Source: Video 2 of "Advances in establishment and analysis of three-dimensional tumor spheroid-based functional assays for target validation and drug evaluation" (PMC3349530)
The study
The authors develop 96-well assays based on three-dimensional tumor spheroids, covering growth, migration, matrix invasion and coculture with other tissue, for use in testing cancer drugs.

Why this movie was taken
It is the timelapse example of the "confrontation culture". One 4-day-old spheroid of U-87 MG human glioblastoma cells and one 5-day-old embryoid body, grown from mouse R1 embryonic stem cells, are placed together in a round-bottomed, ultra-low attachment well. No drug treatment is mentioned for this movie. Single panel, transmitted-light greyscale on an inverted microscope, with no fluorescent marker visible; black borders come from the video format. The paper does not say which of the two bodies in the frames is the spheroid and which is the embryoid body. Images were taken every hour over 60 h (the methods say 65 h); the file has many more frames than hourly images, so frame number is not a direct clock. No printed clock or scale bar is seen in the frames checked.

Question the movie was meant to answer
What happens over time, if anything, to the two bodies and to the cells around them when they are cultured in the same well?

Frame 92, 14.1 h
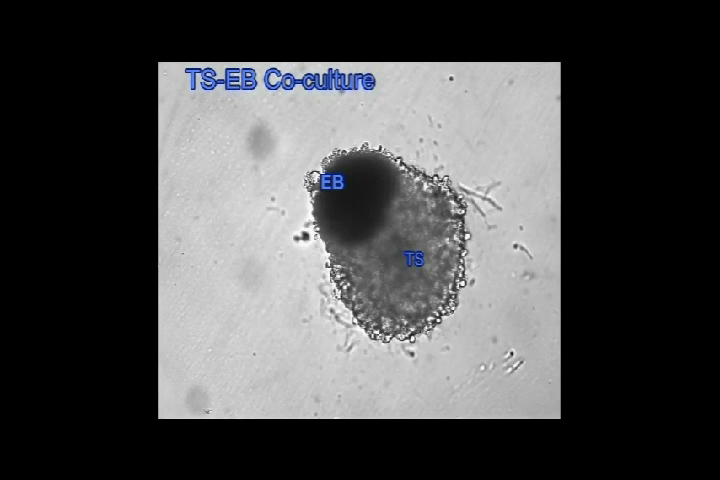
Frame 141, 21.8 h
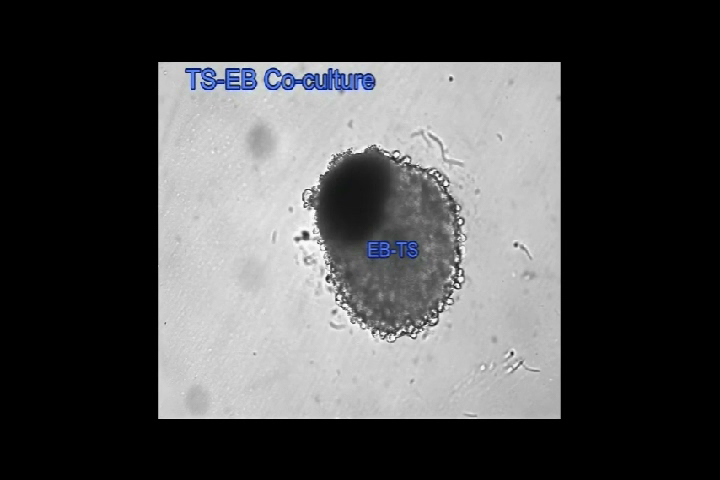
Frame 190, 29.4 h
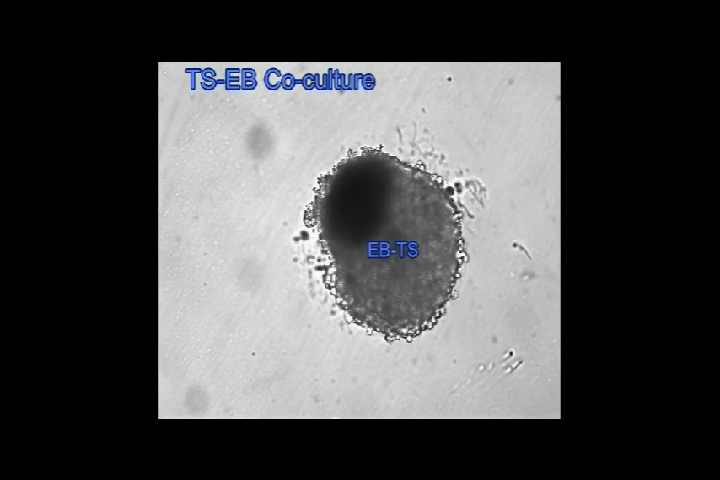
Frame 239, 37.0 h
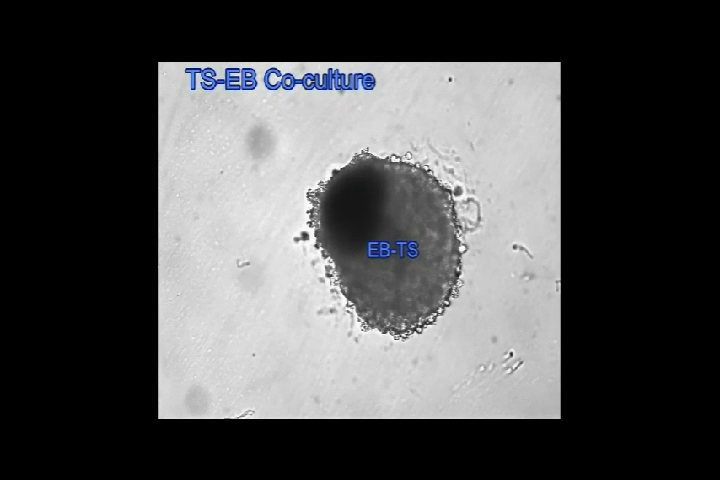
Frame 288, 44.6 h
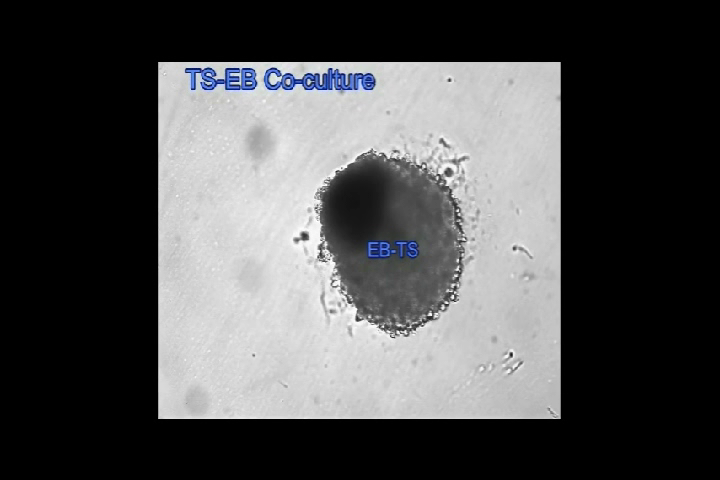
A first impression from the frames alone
The tumour tissue loses its translucent mottling from the interior outward as it darkens. Seen: the tumour side is grainy and fairly translucent at 14 h and becomes a dark, even mass by 50-60 h, while the medium does not darken. The loss looks spatially ordered. By about 36-45 h the region near the embryoid core and the centre is smooth, while bright mottles remain along the free tumour rim and shoulder; these then fade. Inference: something changes in the tumour interior first. The simplest cause is geometric, because a rounding body thickens most at its centre. Alternatives are compaction, interior death, matrix deposition, or embryoid cells spreading into the tumour. The last would reverse the direction of invasion that the assay assumes. The starting spheroid already had a slightly darker centre, which favours the geometric reading.

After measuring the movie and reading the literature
Tumour ball darkens as it matures
In this one film the see-through, grainy tumour half of a fused tumour-embryoid pair turns dark and even over two days, but tumour balls of the same cell line darken in the same way on their own, so the embryoid tissue is not needed to explain most of it.

What could not be tested comes first: there is no depth image, no lone U-87 movie in the same well, no like-with-like pair and no species stain. The change is seen; its cause is inferred, from one fused pair.

A young glioblastoma spheroid is a loosely packed, grainy ball that passes much light. Here one fuses with a mouse embryoid body and its side becomes dark and even. That part of the first reader's note is real: in all 6 depth bands, 21 of 21 images after 40 h are darker and smoother than at 14 h. The background brightens and fixed scratches stay sharp.

The inside-to-outside order is half right. Deep tissue is smoother than shallow tissue in 41 of 41 images between 20 and 58 h. But it began smoother. Scaled to its own start, it leads in only 19 of 41. So texture shows no front moving outward; it declines together over a starting gradient, with a rim of rounded cells that stays grainy. Opacity does rise more inside.

The embryoid body is not needed. The one lone U-87 spheroid in Video 1 darkens centre-first, OD 0.51 to 1.15 in 41 h, while KNS42 changes little. Figure 2b shows lone U-87 in the same plates going from mottled on day 4 to dark and even on day 7, as volume about triples. This meets much of the reader's refutation condition. The gelatin control is imperfect: it loses focus, its centre lightens slightly after 49 h, and its texture loss is late.

Growth and packing in depth is the simplest cause. The fused outline shrinks, so any growth must go upward. An ellipsoid thickness map explains 9% of the tumour-side pattern at 4 h and 63% at 56 h, so it is not the whole account. Side-view work ties spheroid dark cores to height (PMC11820107); closer packing without lysis is also known (PMC10212087). Interior death is unlikely: day-7 U-87 sections are homogeneous.

A small residue remains beside the dark core, where tumour is darker than distant tumour at equal rim depth in 40 of 43 images after 20 h. The area below a fixed brightness also grows, 4.1k to 4.8k px, correcting my earlier claim that the core shrank. Overlap of the two rounding bodies is the likely reason. Entry of mouse cells is not excluded, and CD34 strands do enter the tumour in another specimen, as the authors report.

The paper prints these frames (Figure 5f) without comment on darkening in the passages I read. The phenomenon is ordinary.

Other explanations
Embryoid cells spreading into the tumour: about 12% as a contributor to the near-core excess, about 3% as main cause. For: near-core excess appears after 20 h (40 of 43 images); the area darker than a fixed level (T<0.25) grew from 4.1k to 4.8k px between 12 and 57 h, which corrects my earlier reading that the core shrank; CD34-positive strands enter the tumour in another specimen at 60 h (S7). Against: lone U-87 darkens without embryoid cells; far tumour also darkens, 0.68 to 0.99. The fixed-level growth is also what darkening tumour at the core margin alone would give.
Overlap of the two bodies in projection: likeliest cause of the near-core excess (about 65%, inferred). For: the outline rounds, long axis 197 to 180 px. Against: not separable without side views.
Interior death: about 5%. Against: Figure 3 day-7 U-87 sections are homogeneous and the text says central necrosis was not evident; no death marker in the pair itself.
Matrix deposition: not testable.
Lighting, focus or compression: under 5%. Against: checks. For: scratch sharpness fell by about 10% and MPEG smoothing lowers texture.

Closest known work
PMC3349530 (source, opened): Figure 2b, lone U-87 goes from mottled to dark between days 4 and 7 in the same plates. Same cells, plate and time span; no embryoid body, no measurement.
PMC11820107 (opened), nearest outside paper: side views of DU 145 spheroids; width shrinks while height grows, and a brightfield dark core appears at about 250 +/- 15 um height whatever the seeding number; also images fusion. Same optical cause proposed; other cell line, like-with-like fusion.
PMC10212087 (opened): T47D spheroids gain an optically dark centre by day 20, with closer-packed, unlysed inner cells. Other cell line and age.
PMC13577338 (abstract opening only): brightfield necrosis identification.
Left as new: only a small, single-movie excess of darkening beside the embryoid core; no paper found on it in three related searches.

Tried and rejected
First segmentation failed on the black border, redone. KNS42 segmentation in a check caught the border, redone. Rim-zone half-times (22-39 h) gave no clean order. A rim-distance power-law thickness fit was unstable, replaced by an ellipsoid. Core-margin width was noisy (7-32 px), so no invasion rate. My earlier statement that the dark core shrank (4.7k to 4.0k px) is WITHDRAWN: its threshold moved with tumour brightness; at a fixed level it grew. The tumour-side area figure shared that moving boundary and is replaced by whole-body area. Texture inside the core is at a noise floor.

